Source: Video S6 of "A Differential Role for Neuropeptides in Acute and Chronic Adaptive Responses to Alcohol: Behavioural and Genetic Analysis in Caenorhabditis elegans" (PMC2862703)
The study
The authors test how worms move and navigate towards food on agar plates (a 'food race') when exposed to ethanol for a short time, or after long exposure and removal, and compare wild-type worms with mutants.

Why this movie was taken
It is one of a set of single-worm recordings comparing ethanol treatments. The worm is an egl-3(ok979) mutant, which lacks a proprotein convertase homologue needed to process most neuropeptides. It is filmed in the presence of 250 mM ethanol, as the short-exposure condition. Worms are young adults (1 or 2 days after the L4 stage), placed on a food race plate 2 cm from the edge opposite the bacteria and filmed after 5 min there. Single panel, grey-scale, dissecting microscope, no fluorescent marker; the worm is darker than the agar. Methods give 30 s recordings of up to 150 frames (about 0.2 s per frame), played back at 2x speed. No scale bar or clock.

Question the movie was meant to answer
How does a worm lacking egl-3 move and hold its body while exposed to a high dose of ethanol?

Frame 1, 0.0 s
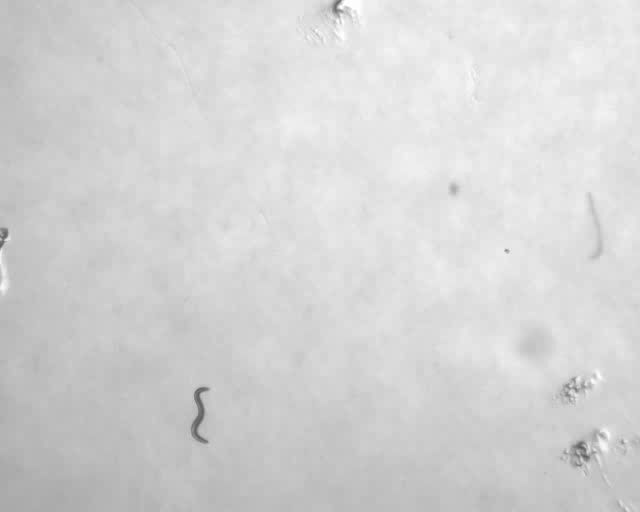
This adult *C. elegans* crawls using body-wall muscle along its dorsal and ventral sides. Cholinergic motor neurons contract one side while GABAergic neurons relax the opposite side. Stretch feedback passes each bend along the body, and command interneurons set forward or backward travel. Neuropeptides released from dense-core vesicles tune this circuit's arousal, speed and posture. Without EGL-3 most propeptides are not properly processed, so fast transmission remains but much of its modulation is lost; in other work egl-3 mutants are already sluggish off the drug.

Ethanol at 250 mM is known to depress worm locomotion, partly by opening the BK potassium channel SLO-1, which reduces neuronal excitability and transmitter release. The recording asks how the circuit copes with ethanol when peptide signalling is impaired.

After about five minutes of exposure, the worm still holds a patterned posture: three alternating bends, roughly one and a half waves, with both ends hooked toward the same side. Dorsal and ventral muscles are therefore differentially shortened along the body, and the animal is neither straight and limp nor tightly coiled. One frame cannot show whether these bends are propagating or simply held, and I cannot yet tell head from tail confidently.

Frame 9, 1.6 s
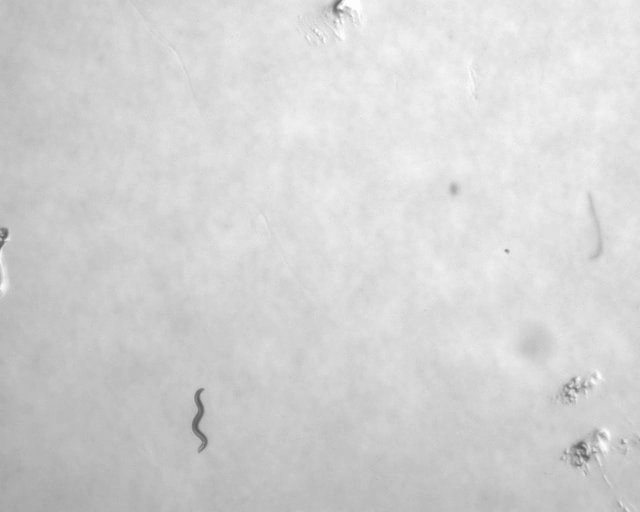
The locomotor circuit is generating and passing on a wave, so the bends are not merely held. One end advances a short way and swings from one side to the other between about 0.6 and 1.4 s, adding a fresh bend. Bends already in the body shift toward the opposite end, whose hook shrinks as it is drawn along the track. Posture therefore goes from about one and a half waves to nearly two.

Wave origin at the leading end fits forward crawling, in which B-type motor neurons pass each bend backward, probably through stretch feedback. The leading tip's paleness suggests the pharynx and so the head, but a reversal is not excluded.

The worm advances by only about a tenth of a body length in 1.6 s, while the bends move about 13% of a body length along it, so they slide slightly backward over the agar and some thrust is lost to slip. Ethanol and lost peptide modulation could both slow the worm; this recording cannot separate them.

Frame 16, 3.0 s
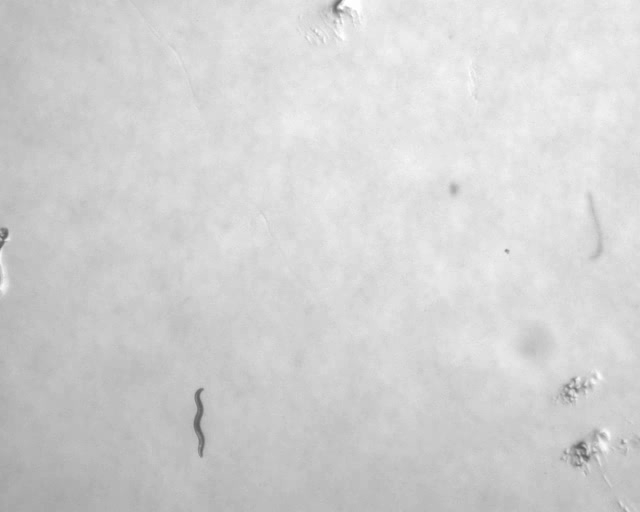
The forward wave slows and loses its grip, and the worm flattens as the wave dies. Until about 2.6 s the bends still move tailward along the body by roughly a tenth of its length, but they become about half as deep and slide over the agar. The presumed head swings out of its sideways bend and reaches forward, while the rear tip stays where it is. The end-to-end gain of roughly 9% therefore comes mostly from unbending, with only a few percent of a body length of real travel.

Flattening means that dorsal and ventral muscles are becoming more equal in length, probably because motor drive to the contracted side is falling. In other work ethanol reduces body-bend amplitude (PMC11478065), consistent with SLO-1 damping excitability. A spontaneous pause, made likelier by the lost peptide-mediated arousal, would look similar.

The head tip makes a small counter-bend around 2.4–2.8 s, which fades by 3.0 s without visibly travelling backward; by then the older bends have stopped moving tailward and edged slightly toward the head. Head motor activity therefore persists, but here it fails to recruit the body; whether this is a brief pause or lasting depression remains open.

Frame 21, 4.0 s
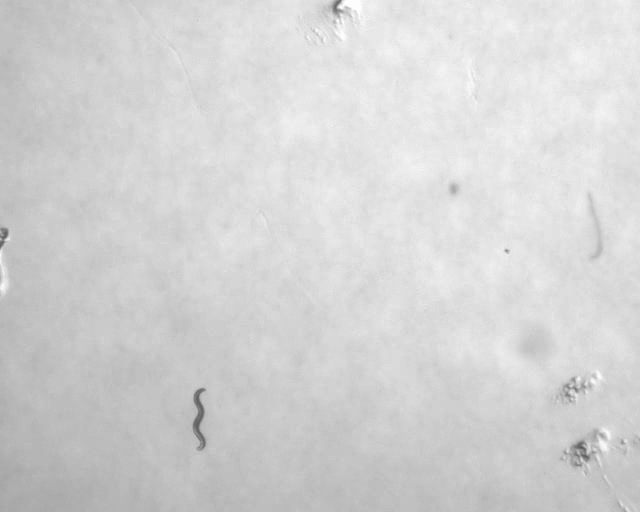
The worm re-contracts its body-wall muscle and makes a short reversal, so the stall was not lasting paralysis. From about 3.0 s all the bends move toward the presumed head, by about 10–14% of the body's length, and become deep again. The bend just behind the head at 3.0 s is carried up to the head by 4.0 s, where it tightens into a sharp hook. The head draws back, the opposite tip is pushed out by only 2–3%, and the body as a whole backs by about 4%, so much of the end-to-end shortening of roughly a tenth is stronger bending.

A wave running toward the head, with both ends moving backward, suggests that A-type motor neurons have briefly taken over. The bends slide headward on the agar by 5–8% of a body length, so most of this wave slips. The hook at the head is deeper than the bend that arrived there, so head muscle probably adds its own contraction on the same side. Motor neurons can still drive both sides under ethanol with peptide processing impaired. Without an off-drug comparison in this recording, neither ethanol nor the mutation can be singled out.

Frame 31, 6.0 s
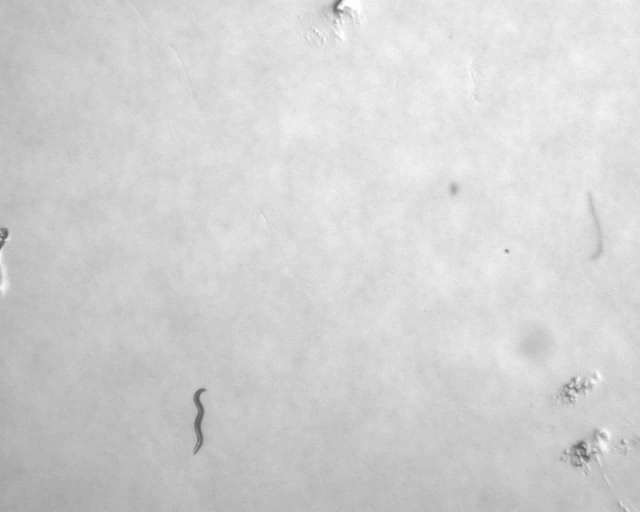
The worm turns forward again, but only its front half takes part and it gains little travel. From 4.0 to about 5.4 s the presumed head uncurls and reaches forward, and the bend that formed its hook passes tailward by about 16% of the body's length while becoming less than half as deep. The bends further back keep their places, and the opposite tip stays put with its hook intact. The body lengthens by roughly 7–9% end to end but advances only 2–3%, so this is mostly a change of posture. By 6.0 s the front bend has slid back toward the head, hinting at another change of direction.

Muscle relaxation is strongest in the front half, while the rear hook persists, perhaps through sustained muscle tone or simply because nothing moves it. Head motor neurons stay active, with the tip swinging slightly back to the side by 6.0 s, but here their rhythm recruits only the nearest part of the body and probably couples poorly to the B-type motor neurons behind. Ethanol damping excitability, the missing neuropeptide drive, or both could weaken that coupling.

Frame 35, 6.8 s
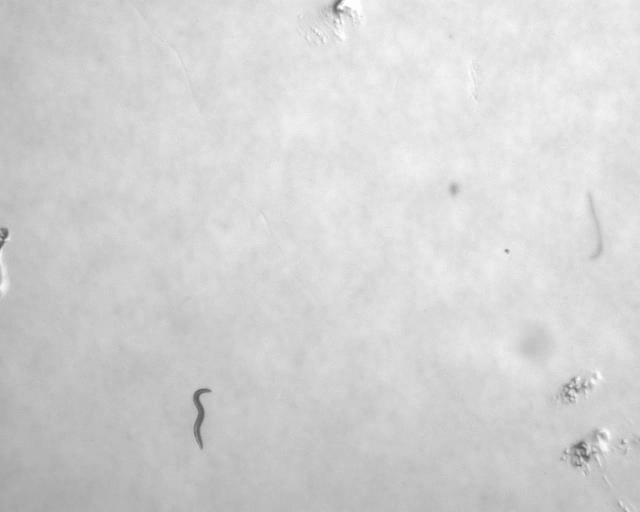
The worm now backs up: a body wave runs from the trailing end toward the presumed head and carries the animal tail-first. The tail tip pushes sideways by nearly a tenth of a body length while its bend stays in place, and the head is drawn back by a similar amount. The bend nearest the head runs off the tip between 6.2 and 6.6 s, leaving the head pointing to the other side. The remaining bends slide slightly headward on the agar, so some thrust is again lost to slip.

Backward command interneurons such as AVA, acting through A-type motor neurons, probably drive this. The long-held tail hook was therefore not unresponsive, and the poor coupling I suggested at 6.0 s must be intermittent, since the circuit can still propagate a wave on ethanol with peptide processing impaired. If I have head and tail swapped, this is forward crawling and the first bout was the reversal; the change of direction stands either way, but its trigger is not visible.

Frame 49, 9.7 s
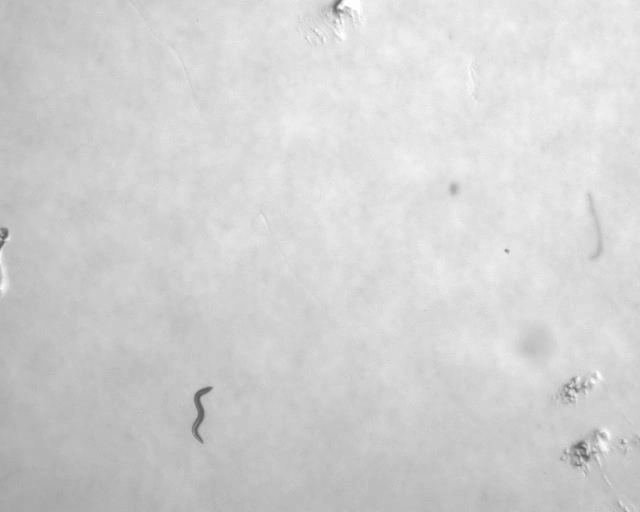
The worm finishes its reversal and switches back to forward crawling, so the circuit can drive waves both ways under ethanol with peptide processing impaired. Until about 7.9 s the tail keeps pushing out and forms a fresh counter-bend, while the head is drawn in and swings to the opposite side. Travel then slows and nearly stops until about 8.7 s; then the head swings back and advances, and the tail's new bend straightens as it is pulled back along its path. By 9.7 s the posture closely resembles that at 7.2 s.

Probably AVA drive to A-type motor neurons falls and AVB drive to B-type neurons recovers; the brief hold may reflect that handover. The bend nearest the tail stays almost fixed on the agar, so the rear grips well, while bends further forward still slide. Poor progress therefore comes partly from short, opposing bouts: each has so far covered only about 5–20% of a body length, and they largely cancel. Frequent switching could reflect ethanol, lost peptides or ordinary behaviour.

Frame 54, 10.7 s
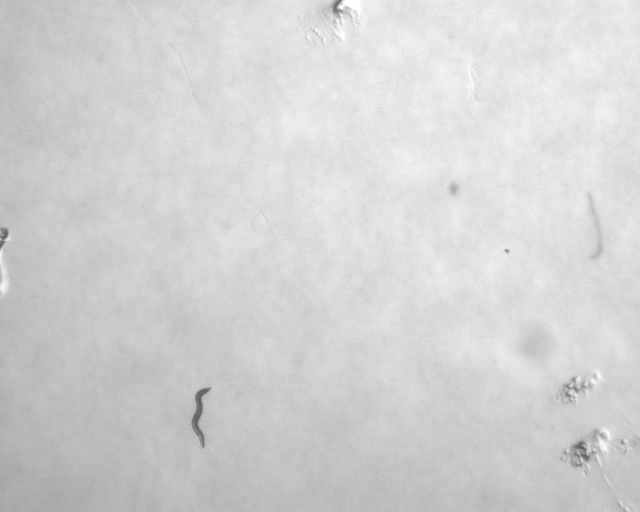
The worm extends its forward bout, and its motor circuit passes a wave from the presumed head along the body, but much of that wave slips instead of propelling it. Between 9.7 and about 10.3 s the head pushes forward by roughly 7% of a body length, then slows, and its tip begins to curve to the other side. Meanwhile the front bend travels tailward by about a tenth of a body length on the agar, and the bends behind it by 3–4%. The tail follows by only a few percent, so part of the head's gain comes from the body lengthening.

Head motor neurons are therefore probably starting the next half-cycle while B-type neurons carry existing bends backward, so head and body are coupled here. Shallow bends may push poorly against the agar, which would fit ethanol-weakened muscle drive, lost peptide modulation or low traction. The better grip noted at 9.7 s applied mainly near the tail; the front bends clearly slip.

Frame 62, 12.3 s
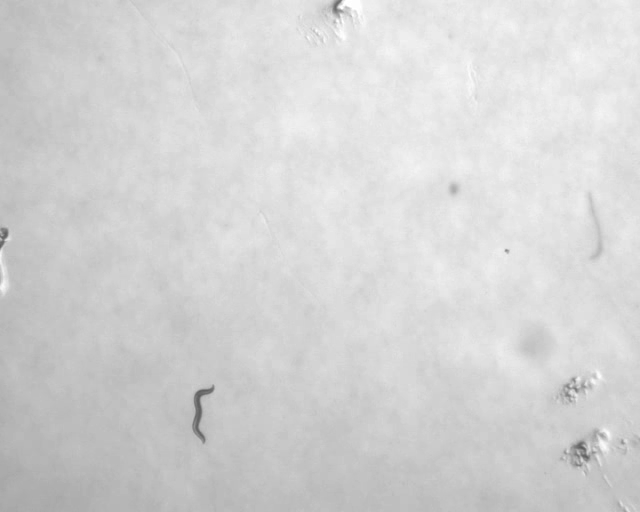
The worm ends its forward bout and reverses again, so its command circuit changes direction for a second time within about six seconds. The presumed head first completes the half-cycle it had begun, hooking to the other side by 11.3 s without gaining ground. From about 11.5 s that hook unwinds off the tip, and the head is drawn back by roughly 7% of a body length. Meanwhile the tail pushes out a similar distance and curls into a new counter-bend by 12.1–12.3 s. The bends in between run headward along the body by about 7–15% of its length, and they also slide 4–8% of a body length headward on the agar.

New bending at the tail, with bends moving toward the head, again fits AVA-driven A-type motor neurons. The body backs by only about 6%, little more than half of what the bends move along it, so slip costs thrust in this direction as well. Short opposing bouts and slip together account for the poor progress. The trigger is not visible; weakened support for forward drive, from ethanol or lost peptides, is possible, but so is spontaneous switching.

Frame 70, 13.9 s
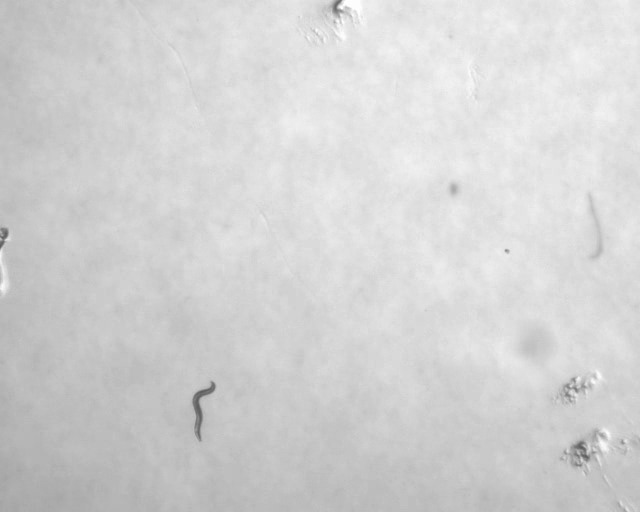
The worm pauses, then resumes the same reversal, so its backward circuit can stop and restart without an intervening forward bout. From 12.3 to about 13.3 s the body bends and tail barely move, while the presumed head tip straightens slightly. Between 13.3 and 13.9 s the tail pushes out by roughly 5% of a body length and its counter-bend tightens into a hook. Over the same moments, the bend nearest the head fades toward the tip, leaving the head drawn back and pointing nearly straight.

Residual AVA drive to A-type motor neurons probably outlasted the hold, or recovered after it. The hold at 8.7 s therefore need not have marked a forward–backward handover; pauses also interrupt a single bout. Mid-body bends end up slightly headward on the agar, so a little thrust slips.

Halting drive thus adds to opposing bouts in limiting travel. It would fit reduced excitability under ethanol or missing peptide-mediated arousal, but this worm alone cannot tell them apart.

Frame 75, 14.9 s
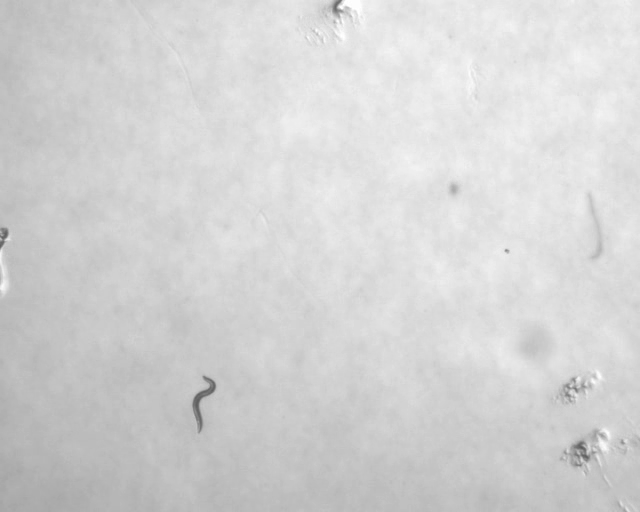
The worm carries on with its reversal and now sustains it without another stop, so the halting backward drive seen earlier was intermittent. Between 13.9 and 14.9 s the tail pushes out of its hook by about 12% of a body length, turning the tight curl into a full, rounded bend. The presumed head is drawn back by roughly 10%. Its last shallow bend runs off the tip by about 14.5 s, swinging the head to the other side before it turns partly back.

New curvature at the tail and loss at the head again fit AVA-driven A-type motor neurons passing bends headward. The bend nearest the tail stays almost fixed on the agar, and the next slides only slightly headward, so nearly all of this wave becomes travel. Since about 11.5 s this reversal has covered almost a quarter of a body length, about as much as the one that ended near 8.5 s. Ethanol with impaired peptide processing therefore slows or fragments travel without preventing a sustained backward wave.

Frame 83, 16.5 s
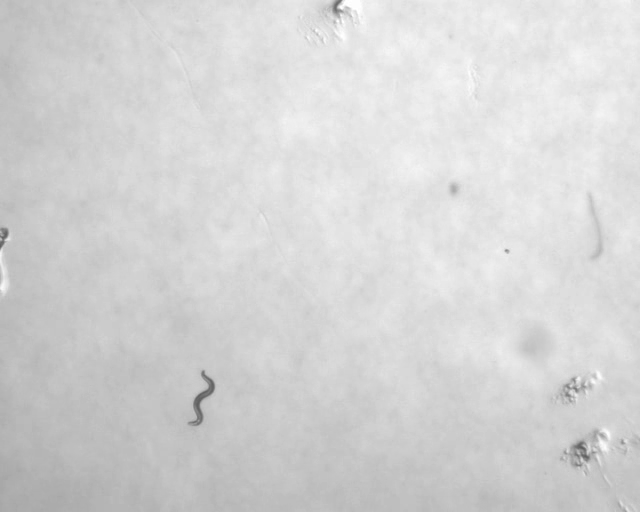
The worm finishes its reversal, and its head muscles turn the last arriving bend into a deep hook. The tail pushes out by about 6% of a body length, mostly between 14.9 and 15.5 s, forms a small counter-bend at its tip, and stops by about 15.9 s. From about 15.7 s the presumed head curls sideways into a hook that is deepest, close to a right angle, at about 16.0 s. By 16.5 s the hook begins to open and to move back from the tip, and the front of the body edges forward by a few percent while the tail stays put.

The hook lies on the same side as the shallow bend that the reversal carried to the head, and it becomes about three times as deep. Head motor neurons therefore probably amplify that bend as AVA drive to A-type motor neurons falls. In other work, reversals often end in a sharp head bend that reorients the worm; this may be one, or the prelude to another forward bout.

Head bending therefore remains strong on ethanol with peptide processing impaired, and the rest of the body has barely followed yet.

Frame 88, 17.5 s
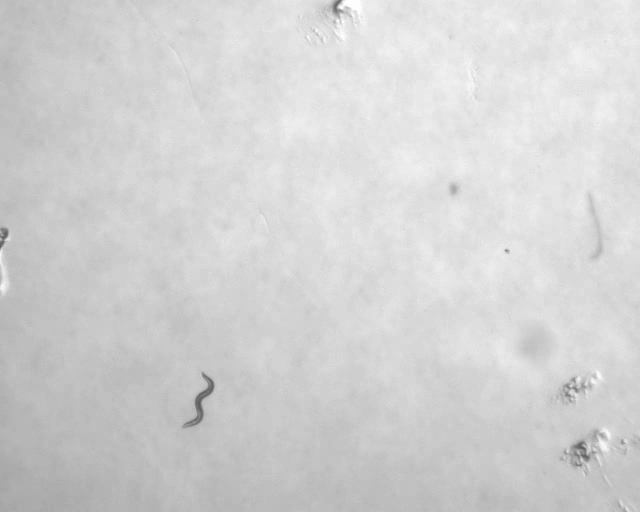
The worm has begun another forward bout, and the bend made at its head starts to travel into the body. The presumed head advances by roughly 8% of a body length and its hook opens at the tip, but the bend itself stays deep and moves from about a sixth to a quarter of the way along the body. The bends behind it shift tailward along the body by a few percent while staying almost in place on the agar, and the tail tip loses its small terminal hook and is drawn in by nearly 3%. The front thus gains about twice what the rear does, so roughly half of the head's gain is unbending and half is travel.

AVB drive to B-type motor neurons is probably recovering, so that the head's half-cycle engages the body, with the pull at the tail as the sign. Of the two possibilities at 16.5 s, the deep head bend now looks like the prelude to forward movement rather than a tight turn. Ethanol with impaired peptide processing thus leaves direction switching intact, but this restart is gradual; no off-drug comparison in this recording shows which factor slows it.

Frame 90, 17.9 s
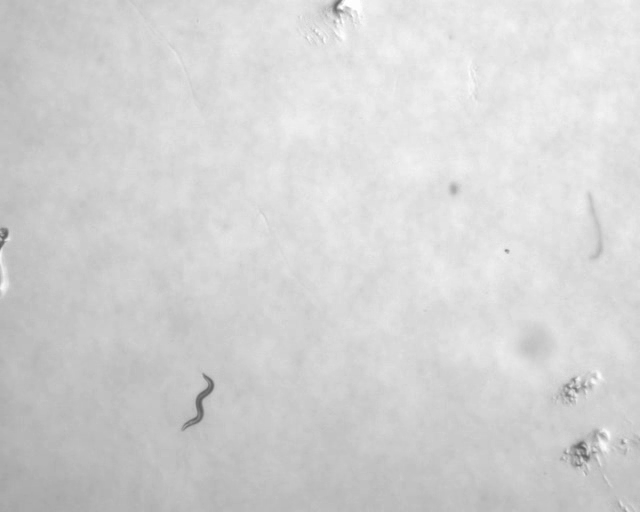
The worm continues its forward bout, and the head motor circuit starts the next half-cycle. Over 0.4 s the presumed head swings away from its former hook by about 4% of a body length, and its tip begins to curve toward the opposite side. The former hook, now a bend just behind the head, moves a little further tailward, to nearly a third of the way along the body, and opens slightly. The tail is drawn in along its path by only 1–2%, while the mid-body bends stay nearly fixed on the agar, so much of the roughly 4% end-to-end gain is unbending at the front.

Head muscle on the side that was shortened is probably relaxing as the opposite side takes over. The tailward passage of the last head bend and the small, continued pull at the tail support recovering AVB drive to B-type motor neurons. The head's alternation thus persists on ethanol with peptide processing impaired; whether this half-cycle recruits the body more strongly is not yet visible.

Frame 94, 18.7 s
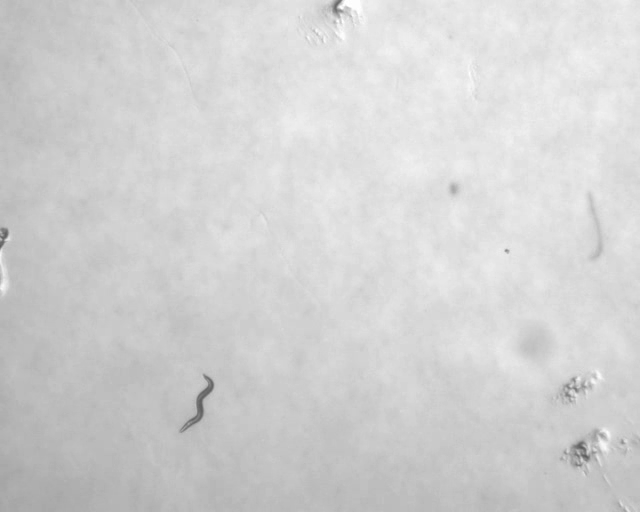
The worm creeps forward at about half its previous pace, with the front still moving more than the rear. Over 0.8 s the presumed head advances by roughly 4% of a body length, while the tail is drawn in along its existing bend by about 2%. The mid-body bends stay almost fixed on the agar, and the bend behind the head opens further, so only part of the gain is travel and the rest is straightening.

The counter-bend starting at the head tip at 17.9 s has not deepened; the front is now nearly straight. Head muscle on the formerly shortened side has probably relaxed, but drive to the opposite side remains weak, giving B-type motor neurons little new curvature to pass back. Low excitability under ethanol, missing peptide-dependent arousal or a spontaneous slowing would all fit. The pale streak inside this leading end, probably the pharynx, strengthens its identification as the head.

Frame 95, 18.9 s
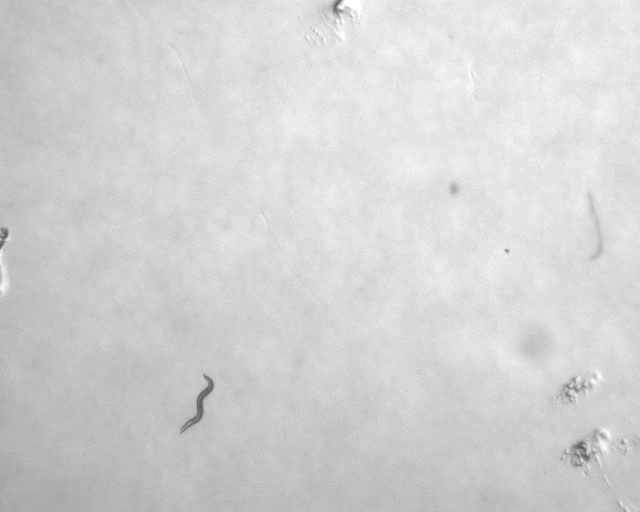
The worm holds its posture almost unchanged over this single 0.2 s step. The presumed head stays nearly straight, the mid-body bends and tail hook keep their places on the agar, and any shift at the head tip is too small to tell from frame-to-frame flicker. The forward creep has therefore slowed further or briefly stopped, and the weak counter-bend at the head tip has still not deepened.

The remaining mid-body and tail curvature shows that the worm has not gone limp; it may reflect continuing muscle tone, or passive holding by the agar. At the earlier pace the head would have moved only about 1% of a body length in this time, so one step cannot separate slow crawling from a true pause, nor say whether ethanol or the loss of peptide processing is responsible.

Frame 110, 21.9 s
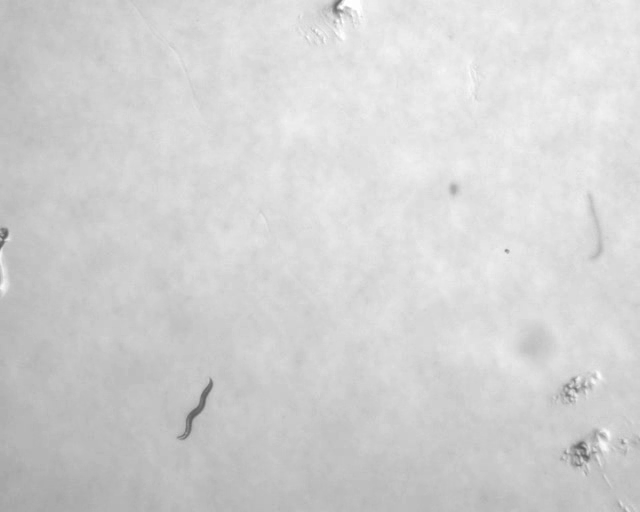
The worm restarts its forward bout and passes a new bend from the head into the body, so the hold at 18.9 s was only a brief lull. From 18.9 to about 20.5 s the head swings into its counter-bend and gains roughly a tenth of a body length. It barely moves until 21.3 s, then hooks to the opposite side by 21.9 s as a fresh bend appears behind it. Older bends shift tailward, and the tail hook opens as the tail is drawn in by about 10%.

B-type motor neurons, probably driven by AVB, are therefore recruiting the body, which answers the doubt at 17.9 s. Yet the middle and rear bends become shallow and the body ends nearly 10% longer end to end, so part of the head's early gain is again straightening. The head bends more sharply than the body, suggesting that drive weakens along the wave. In other work ethanol lowers bend amplitude; lost peptide modulation could contribute, and this worm cannot separate them.

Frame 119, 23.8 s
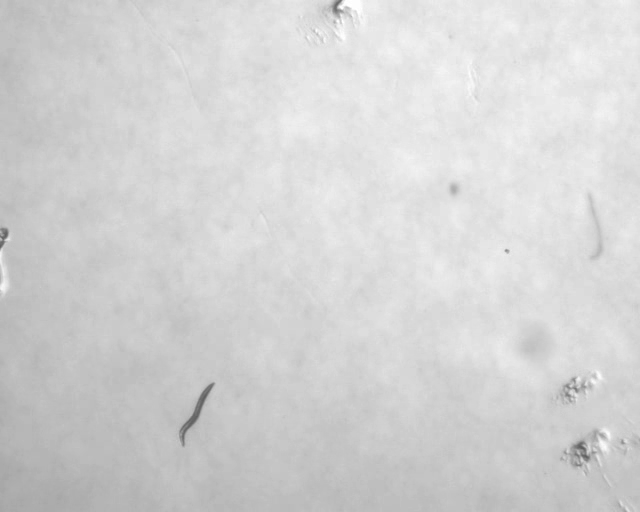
The worm keeps crawling forward, and its circuit completes another head half-cycle while passing bends toward the tail. The head hook opens slowly until about 22.6 s. The head then swings through straight and curls to the opposite side by 23.8 s, leaving a new bend just behind it. Older bends shift tailward, and the small terminal hook at the tail runs off the tip.

The wave gains little ground: along the body axis the head advances by roughly 7% of a body length and the tail by about 3%, partly because the body straightens. The bends slide tailward on the agar much further than the worm advances, so most of their motion is slip. The rear half is nearly straight, which supports my suggestion that drive weakens along the wave. B-type motor neurons probably still relay each bend, but muscle shortening is too weak for good thrust. Ethanol damping excitability, lost peptide modulation or both could produce this.

